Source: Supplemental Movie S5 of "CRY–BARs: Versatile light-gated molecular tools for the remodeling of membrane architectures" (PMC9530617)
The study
The authors fuse the I-BAR domain of the protein MTSS1, which binds the membrane lipid PIP2, to Cry2, a plant photoreceptor that self-associates in blue light. They test what switching on these fusions with blue light does in cultured cells and neurons.

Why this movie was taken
To follow the tool and actin together in a live cell during blue-light exposure. A HEK293T cell co-expresses Cry2-mCh-IBAR (the tool, with I-BAR at the C-terminal end, tagged with mCherry) and Actin-GFP. Confocal microscopy; left panel Cry2-mCh-IBAR (grey), middle panel Actin-GFP (grey), right panel overlay (tool red, actin green, overlap yellow). The 488 nm laser (5% power) that images GFP also activates Cry2, and is applied every 30 s. The printed clock runs from 00:00 to 10:00 min:sec. Scale bar 5 µm. No control cell is shown in this movie.

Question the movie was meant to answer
How, if at all, do the distributions of the tool and of actin, and the shape of the cell edge, change over time under blue light?

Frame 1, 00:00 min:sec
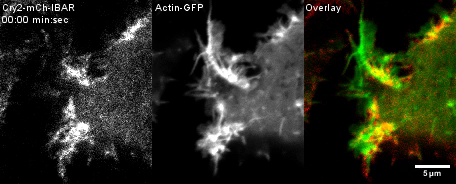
The cell edge is a plasma membrane rich in PIP2, pushed outward by a polymerising actin cortex. MTSS1's I-BAR is known to bind PIP2 membrane and to favour outward, protrusion-type curvature (PMC10173786); whether it also bundles actin filaments directly is disputed (PMC11615175). Clustering by Cry2 should raise its membrane avidity. In other work Cry2 clusters better when tethered to membrane than when free in the cytoplasm (PMC5482817). Pulses every 30 s should keep Cry2 active, and the test is whether clustering redistributes the tool, and whether actin and edge shape follow.

At the start the tool is mostly dispersed: Cry2-mCh-IBAR fills the cell body as a faint, grainy haze, without obvious discrete clusters there. It is already enriched at ruffled edges and protrusion bases, where it partly overlaps Actin-GFP. That probably reflects basal PIP2 binding, since cells kept dark in the study's companion movies also show tool in filopodia, though folded membrane stacks more signal per pixel. The overlap is incomplete: the tall actin-rich spike carries little tool, yet one of its side filopodia holds tool toward the tip, and some fringes along the lower edge carry tool but little actin. Actin thus already builds spikes and ruffles, so later protrusions cannot automatically be credited to light.

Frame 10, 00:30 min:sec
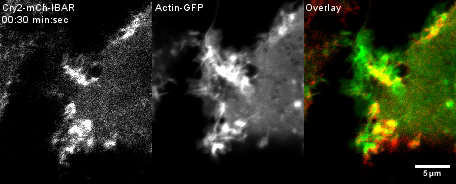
Within one light interval, the cell edge shifts from straight protrusions toward compact, folded ruffles. The tall actin spike is reduced to a thin thread above a broader actin mass, most of its side filopodia are gone, the tool-bearing tail below the lower knots shortens by almost 2 µm, and the lower edge gathers into rounded knots. Cry2-mCh-IBAR consolidates at the same places: the lower tool-rich patches become rounder and more sharply bounded, actin thickens along the tool in the upper ruffle, and a small lower-edge protrusion gains tool with relatively little actin.

This timing fits Cry2 clustering raising I-BAR avidity at sites already holding tool, perhaps crosslinking membrane and actin there. The haze in the cell body persists without discrete clusters, so there is no wholesale recruitment yet. This is also the largest single change so far to interpret with care: the neighbouring cell brightens in both labels at the same moment, so the focal plane probably shifted, which would hide thin filopodia. Spontaneous ruffling could also fold spikes back in 30 s. The dark notch beside the upper ruffle now looks rounder, perhaps a ruffle curling around a gap, though an internal vacuole is possible.

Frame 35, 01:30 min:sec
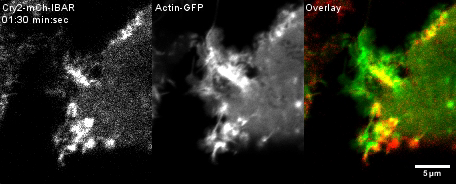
Cry2-mCh-IBAR keeps concentrating at membrane sites it already occupied, and actin follows unevenly. Along the lower edge, the tool-rich, actin-poor patch rounds up and brightens stepwise at 01:00 and 01:30, while its Actin-GFP stays at about half the cell-body level. This fits clustering that raises I-BAR avidity for PIP2 membrane without needing dense actin, though membrane folding there could also add signal. At the neighbouring knot, actin changes from a diffuse blob to a thin strand running inward from the tool patch, perhaps a small bundle anchored at clustered I-BAR.

In the upper ruffle, the tool tightens into a bar that narrows from about 1.8 to 1.6 µm and lies along dense actin, as expected if I-BAR clusters crosslink filaments to membrane, but contraction or folding of the ruffle could produce the same shape. The adjacent dark gap, faintly rimmed by tool, becomes slightly less round but keeps its size, so it is not yet closing. The cell-body haze persists, so redistribution remains local.

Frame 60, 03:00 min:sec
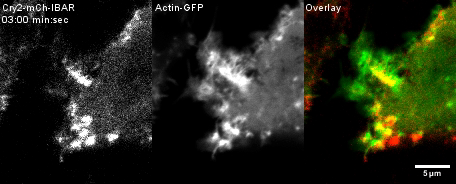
Cry2-mCh-IBAR is condensing into discrete compact domains at the lower edge, where the joined mass of knots resolves step by step into separate, sharply bounded patches. This is the expected trend if Cry2 clustering keeps pulling nearby membrane-bound I-BAR together, although contraction of the underlying ruffles could also do it. Actin in the overlapping knots compacts too, while the tool-rich patch beside them stays actin-poor, so dense actin does not seem necessary to hold clustered tool.

The inward actin strand at the neighbouring knot is gone by 02:00, leaving a short actin spot beside the tool, which weakens my suggestion of a stably anchored bundle. In the upper ruffle the tool bar narrows a little further, to about 1.4 µm, but actin loosens around it into short streaks, so the two are not locked together. The dark gap beside it loses more than a third of its area, so the ruffle is probably folding down over it. Tool along the upper-right edge thins and dims by about a tenth, in step with the cell-body haze, so bleaching may account for much of that loss.

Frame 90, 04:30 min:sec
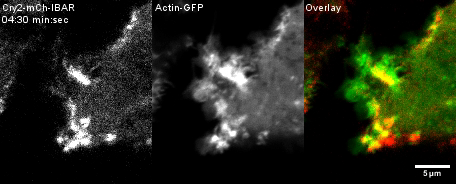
The cell edge keeps losing thin protrusions while tool and actin gather at its base. The fine tail below the lower knots, which carried tool at its tip, shortens at each time point from 03:00 and has merged into the knot by 04:30. Along the side, pointed actin extensions give way to rounded lobes with little tool. Clustered I-BAR may be pulling membrane and filaments together, but ordinary filopodial retraction would look the same.

Cry2-mCh-IBAR now links neighbouring sites: the short patch above the knots lengthens into a thin line along the edge that reaches them, and the actin-poor patch broadens against its neighbour. The separation I described at 03:00 was thus not lasting, and the domains may be coalescing. In the upper ruffle, the tool bar barely changes while the actin streaks thicken around it again, so the tool is the steadier partner. The adjacent gap keeps shrinking, to less than half its size at 01:30 by its dark core, while an actin arc hooks over it, favouring a curled ruffle folding onto the gap.

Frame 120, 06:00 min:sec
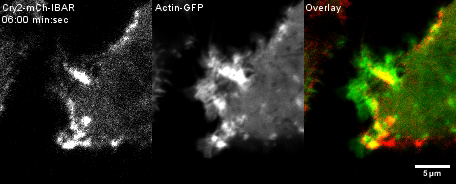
The cell is drawing in its upper ruffle while the tool-rich sites below stay put. The dim actin veil above the bar, left at the foot of the old spike, sinks, and actin-covered area there falls by almost a fifth from 04:30. The bar of Cry2-mCh-IBAR hardly moves, as expected if repeated pulses sustain clustering, while an actin knob beside it becomes more distinct and actin signal nearly fills the adjacent gap. Along the side, the rounded actin lobe becomes ragged and pointed again with little tool, so the loss of protrusions I described is not uniform, and this activity probably does not depend on dense I-BAR.

At the lower edge, the actin-poor patch and the outermost knot flatten into one band of tool along the cell margin, which supports coalescence there; the tool partly encircles an actin core in that knot, perhaps membrane wrapping a small fold seen end-on. The isolated knot farther along the margin stays separate: it elongates by 05:30, then shrinks from about 2.3 to 1.6 µm² as its actin falls from near to half the cell-body level. Loss of tool or a focal shift could explain the shrinkage.

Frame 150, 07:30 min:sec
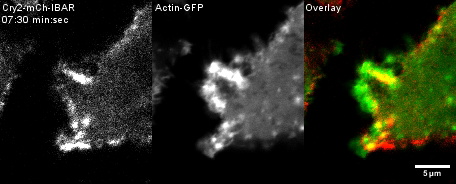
The actin-rich side and upper ruffle of the cell draw in around the tool-rich sites. The upper veil loses about a quarter of its remaining area, the ragged, pointed lobe withdraws between 06:00 and 07:00, and its diffuse Actin-GFP condenses into a brighter, blunter rim that curves toward the upper ruffle around a pocket poor in both labels. Local contraction or folding of a thin ruffle would concentrate actin this way. Most of this rim still carries little tool, so dense I-BAR on the spot is probably not driving it. The Cry2-mCh-IBAR bar keeps its place but swings by about ten degrees and lengthens from about 3.7 to 4.4 µm, as if carried by the retracting ruffle.

The gap beside the bar, nearly filled at 06:00, reopens by 07:30, with actin arching over it and a faint tool rim, favouring a curling ruffle over a closing vacuole.

At the lower edge, the isolated tool spot spreads back into a strip along the margin while actin there stays low. Its shrinkage at 06:00 was therefore not lasting, and clustered tool probably remains mobile along the membrane, or that margin is changing its folding. Tool along the upper-right edge dims again.

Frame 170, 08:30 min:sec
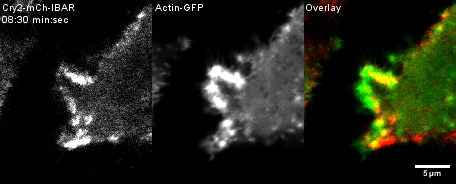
The cell is still retracting rather than settling: its actin-covered area falls by about 6% in this minute, most clearly at the upper ruffle, while the tool-rich sites persist. Faint, thin actin lines stand above the shrinking upper edge, probably retraction fibres, though fine filopodia are possible. The Cry2-mCh-IBAR bar and its actin partner shift only slightly, as expected if repeated pulses maintain clustering, although a stable ruffle could look the same. The actin rim holds its curve, and tool brightens along the inner side of it as the rim moves inward toward that line, so the two labels now lie side by side.

In the lower knots, actin gathers into brighter spots that overlap tool, while the actin-rich foot beyond them, poor in tool, thins and ends in a fine spike by 08:30. That looks like retraction leaving a filopodium or retraction fibre. The isolated tool strip contracts to a compact spot again with little actin, supporting a mobile or refolding membrane domain.

Tool along the upper-right edge breaks into beads as that edge draws in, without a lasting recovery of brightness. The actin arch over the gap weakens, and the gap seems to open outward, more like a notch between ruffles than a vacuole.

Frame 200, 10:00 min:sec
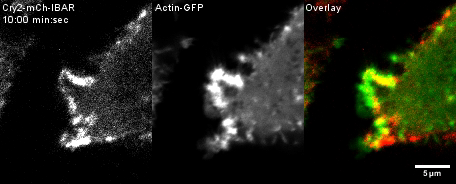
By ten minutes retraction has nearly stopped, with actin-covered area changing by less than 2% since 08:30, and the cell holds Cry2-mCh-IBAR in a stable edge pattern while actin keeps remodelling around it. The upper bar persists with strong actin overlap, its outer end now bending into a line of tool along the inner side of the actin rim. This line brightens by about a tenth and becomes more continuous toward the lower knots although the haze does not rise, so tool is gathering there, or the margin is folding into focus. Sustained clustering may be retaining I-BAR on this PIP2-containing membrane.

Outside the rim, a dim, rounded actin lobe becomes clearer from 09:00 onward with little tool, probably a thin ruffle or a small bleb. The foot's fine spike is lost, while short actin fingers appear along the lower edge, between tool patches and within the tool-bearing margin. They show renewed local actin assembly or refocusing, not clear advance of the edge. The isolated tool spot stays compact and actin-poor.

Overall, tool consolidates at pre-existing edge sites, with partial actin coupling, fewer long protrusions and about a fifth less actin-covered area. The cell-body haze remains but is about 40% dimmer than at the start, through bleaching, local redistribution or both. Without a control in this movie, light-driven change cannot be separated here from spontaneous ruffling.

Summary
The plasma membrane of this HEK293T cell is pushed out by polymerising actin. I-BAR domains are known to bind PIP2, and Cry2 self-association in blue light should strengthen that hold by bringing many I-BARs together. At 00:00, Cry2-mCh-IBAR is a haze in the cell body, already enriched at ruffles and in one thin filopodium, while actin builds a tall, tool-poor spike. By 00:30 the spike is reduced to a thread, with a probable focal shift, and by 01:30 tool is gathered into a bar in the upper ruffle and rounded knots at the lower edge. From 03:00 to 04:30 the knots sharpen and then link along the margin, the last long tail is absorbed, and the gap beside the bar shrinks. From 04:30 to 08:30 the upper actin veil and the side lobe draw in to a bright, blunt rim, the bar tilts with them, and the gap reopens as a notch. By 10:00 retraction has nearly stopped and tool lines the inner side of the rim down to the knots. The actin-covered area has fallen by about a fifth. The haze persists without clusters but is about 40% dimmer, against about 10% for actin, which mixes bleaching with any redistribution.

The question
The movie describes the changes clearly: tool consolidates from loose edge patches into a bar, knots and margin line (00:00, 01:30, 04:30, 10:00). Actin gathers beside much of it, strongly overlapping in the bar but scarcely in the lower-margin patch. The edge changes from long spikes to compact, blunt ruffles, mostly in the first 30 s and then by steady retraction from 04:30 to 08:30. The cause cannot be settled from this one cell, which has no dark period or control; spontaneous ruffling, focus and laser stress could each contribute. The study's companion movies make light the likelier cause. In one cell kept dark for about five minutes, filopodia keep moving and sharp tool signal at the edge stays level; it then roughly doubles under blue light as filopodia collapse, and returns to the dark level about five minutes after the light ends. The authors report clustering and retraction in all 51 cells with this tool, whereas a variant that stays cytosolic left filopodia unaffected in 96% of 52 lit cells, which argues against light alone.

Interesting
1. Tool without matching actin: the lower margin holds persistent tool with about half the cell-body level of Actin-GFP (01:30 to 10:00). Membrane binding may suffice for retention. In other work Cry2 clusters better on membrane than in cytoplasm (PMC5482817), which would also explain why the haze never forms puncta. The pattern is clear, the reason is not; a PIP2 sensor, a neutral membrane marker and an actin-binding mutant of I-BAR would test it.

2. Actin retracts toward a line of tool: at 05:00 the side lobe lies well outside the tool, and by 10:00 the bright actin rim sits against it, with a dim actin lobe outside. Tool may mark the ruffle's base, where membrane folds and withdrawal stops. I am moderately sure of the arrangement and unsure of the cause; z-stacks with a membrane dye, or correlative electron microscopy, could show the geometry.

3. Long protrusions are lost although I-BAR domains are known to favour protrusion. The companion movies support a light effect, so the puzzle is the mechanism: dense clusters might crosslink membrane and actin, stiffen the membrane or sequester PIP2. In melanoma cells, I-BAR filopodia that lose their actin mostly stall or retract (PMC2682576), so actin withdrawal is another route. Confidence in any one mechanism is low; imaging actin in a colour that does not activate Cry2, before, during and after blue light, would show whether actin or tool moves first.

